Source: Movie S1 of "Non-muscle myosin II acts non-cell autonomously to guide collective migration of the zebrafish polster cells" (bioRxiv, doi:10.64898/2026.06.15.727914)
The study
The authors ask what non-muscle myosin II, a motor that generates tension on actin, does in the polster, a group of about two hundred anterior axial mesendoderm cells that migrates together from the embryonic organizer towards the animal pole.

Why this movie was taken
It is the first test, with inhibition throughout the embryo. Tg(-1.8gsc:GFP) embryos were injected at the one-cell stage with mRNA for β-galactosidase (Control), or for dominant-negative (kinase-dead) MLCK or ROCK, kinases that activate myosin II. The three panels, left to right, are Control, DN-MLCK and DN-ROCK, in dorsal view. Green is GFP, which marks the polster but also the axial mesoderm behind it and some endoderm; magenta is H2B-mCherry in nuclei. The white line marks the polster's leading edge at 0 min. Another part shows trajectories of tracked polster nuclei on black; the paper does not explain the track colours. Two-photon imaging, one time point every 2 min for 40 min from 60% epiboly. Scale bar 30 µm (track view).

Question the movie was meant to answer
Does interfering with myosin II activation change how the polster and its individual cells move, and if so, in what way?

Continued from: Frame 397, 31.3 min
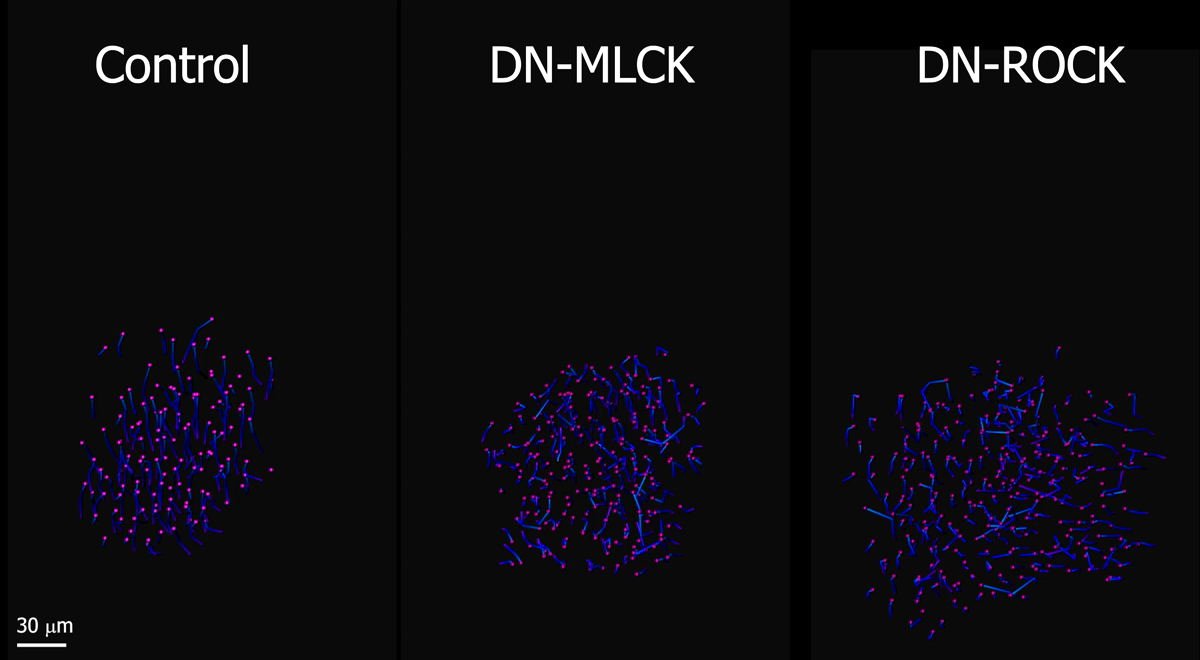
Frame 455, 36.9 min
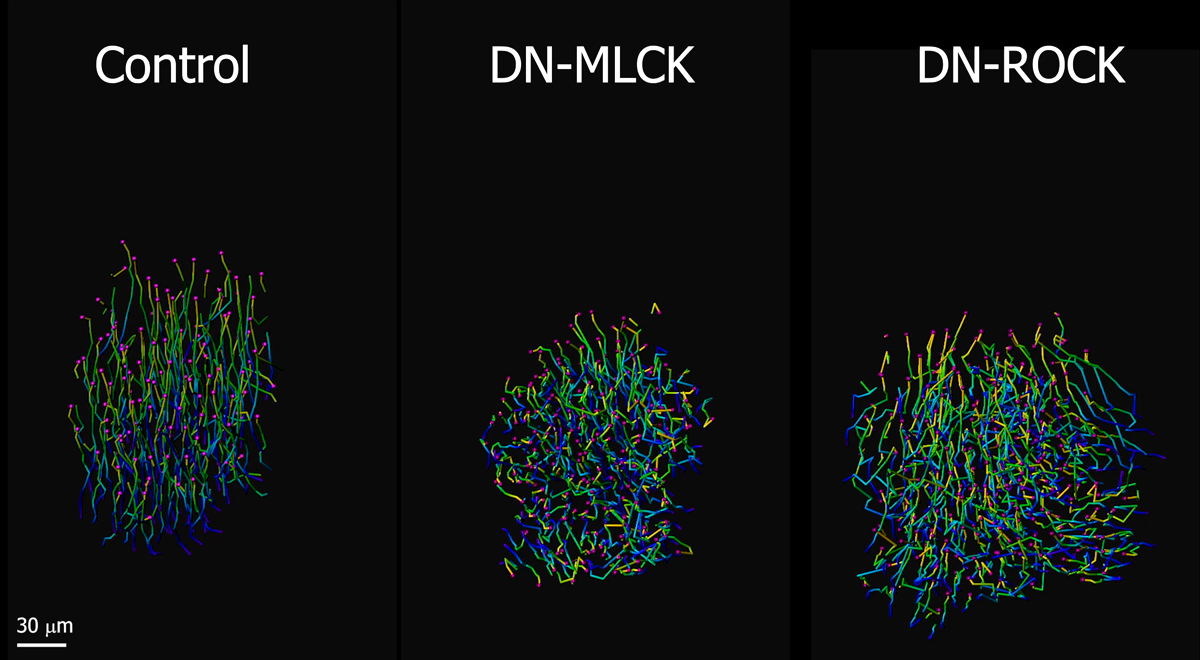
Over this stretch the control polster moves coherently and lengthens, while cells with lowered MLCK or ROCK activity spend much of their movement on turns. Control leaders gain about 45 µm along long, nearly parallel tracks; the rearmost nuclei follow in the same direction but gain only about 25 µm, so the group stretches along its path as it migrates.

DN-MLCK and DN-ROCK fronts gain only about 20-25 µm. DN-MLCK interior and rear nuclei build short, tangled paths, and the group's rear slips a few micrometres back toward the margin. DN-ROCK is patchier: one anterior side becomes mostly aligned toward the animal pole, and opposite flank nuclei curve animalward and toward the midline, but deeper and rear cells there still kink or run sideways. Guidance cues are thus probably still present, with low contractility making cells worse at holding or sharing direction.

The track colours change from base to tip in all three, so they probably encode time, not speed.

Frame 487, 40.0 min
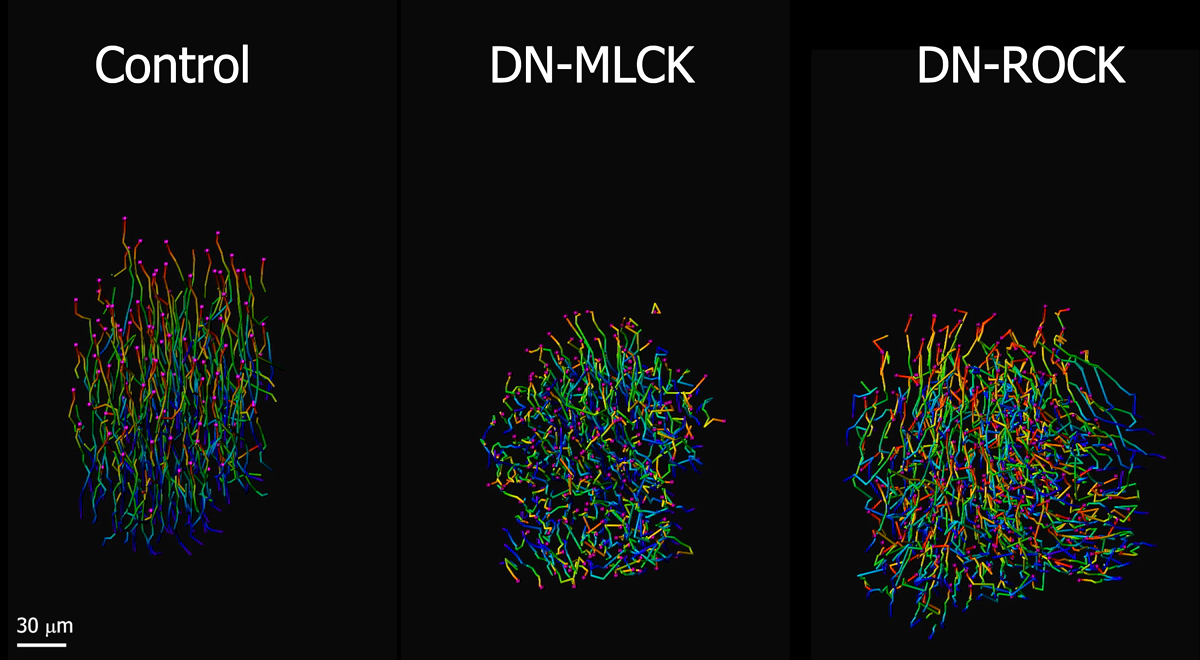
The control polster finishes as it began, with its cells sharing one heading. Its leaders gain about 10-15 µm over two updates, and most paths stay nearly parallel to the animal-vegetal axis through the whole group. Cells with lowered ROCK activity are still moving but remain poorly aligned: some leaders gain up to about 10 µm, while the foremost one shifts sideways by about 6 µm, and a lone flank nucleus moves outward and then turns back. New interior segments point in many directions.

The DN-MLCK front hardly moves, and one flank nucleus goes outward. Its tracks do not extend in the last update, which runs one time point past the end of the earlier passes. All three then hold still.

About 90% of control path runs within 30° of the animal-vegetal axis, against just over half in either DN embryo. Median nuclear steps are about 6 µm per update in the control and 3.3-3.7 µm in the DN groups, but sideways spread is similar in all three. What is lost is thus mainly the shared animalward component, probably through less stable polarity or weaker force sensing. Marginward tissue movement could contribute, and embryo-wide inhibition cannot show whether polster cells themselves need myosin II; mosaic or transplant tests could.

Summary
The polster crawls collectively from the organizer toward the animal pole, its cells extending actin-rich protrusions and sharing direction, probably through cadherin contacts. The movie plays the same 40 min three times, about 3.6 min per update: as tissue (to 18.6 min on the label), with tracks over GFP (19.1-28.4) and as tracks alone (28.8-40.0, one time point longer).

In the first pass, the control polster advanced about 85-90 µm as a cohesive group, its leaders repeatedly forming pointed processes. The DN-MLCK and DN-ROCK polsters advanced only about 40 µm, unevenly, sometimes briefly matching control (11.8-13.5). They still protruded and changed shape, and DN-MLCK cells still separated chromosomes.

Control nuclei moved along long, nearly parallel paths, leaders faster than rear cells, so the group lengthened. In both DN embryos, paths bent and diverged from the first minutes (30.7), through the interior as well as the flanks, though a forward bias remained. Nuclear steps shortened from about 6 µm to 3-4 µm, mostly by losing the animalward component. Lowered contractility probably leaves crawling machinery working but weakens cells' ability to hold or share polarity.

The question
Yes, as imaged: interfering with myosin II activation roughly halves the polster's net advance, shortens its cells' steps and makes them less aligned, without stopping them. The start and end lines at 18.6 min show the slower advance; tracks at 24.2, 28.4 and 40.0 show weaker alignment. About 68% of control steps point within 45° of the animal pole, against about 37% (DN-MLCK) and 43% (DN-ROCK).

The answer is partial. Surrounding tissue moves differently: over 40 min, nuclei ahead of the front shift about 15 µm animalward in control but about 25-30 µm (DN-MLCK) and 10 µm (DN-ROCK) toward the margin. Measured against them, DN-MLCK advances and points animalward about as well as control, while DN-ROCK still advances less. These nuclei may be dragged by the polster, carried by epiboly or moved by embryo rotation, so the right reference is unknown. Some tracks are probably mislinked, and one embryo is shown per condition. Because inhibition is embryo-wide, the movie cannot show whether polster cells themselves need myosin II. ROCK also has other targets, although two kinases giving similar defects supports a shared myosin II cause.

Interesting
1. DN-ROCK disorder is patchy: one anterior side runs animalward, and some opposite-flank cells curve animalward and midline-ward (40.0). Guidance or convergence cues may persist. Moderate confidence. Test: map local alignment in several embryos against injected mRNA level and phospho-myosin.

2. Leader shape differs: control leaders bear pointed processes (10.2, 28.4), while DN-ROCK leaders are often rounded and lobed, with only intermittent spikes. Lowered ROCK may alter protrusion type or stability. Low to moderate confidence, because brightness differs. Test: mosaic membrane and actin labels, measuring protrusion type, lifetime and angle.

3. Tissue around the DN-MLCK polster moves steadily toward the margin (0.0-18.6), including an unusually large nucleus, about 15 µm across against 9 µm for its neighbours, that travels about 45 µm. Stronger epiboly, less drag by a weaker polster, or embryo rotation could each cause this flow. High confidence in the flow, low in its cause. The large nucleus could be yolk syncytial, enveloping-layer or polyploid after failed cytokinesis. Test: resolve layers in depth, use a fixed landmark such as the margin, and subtract tissue motion from polster tracks in many embryos.

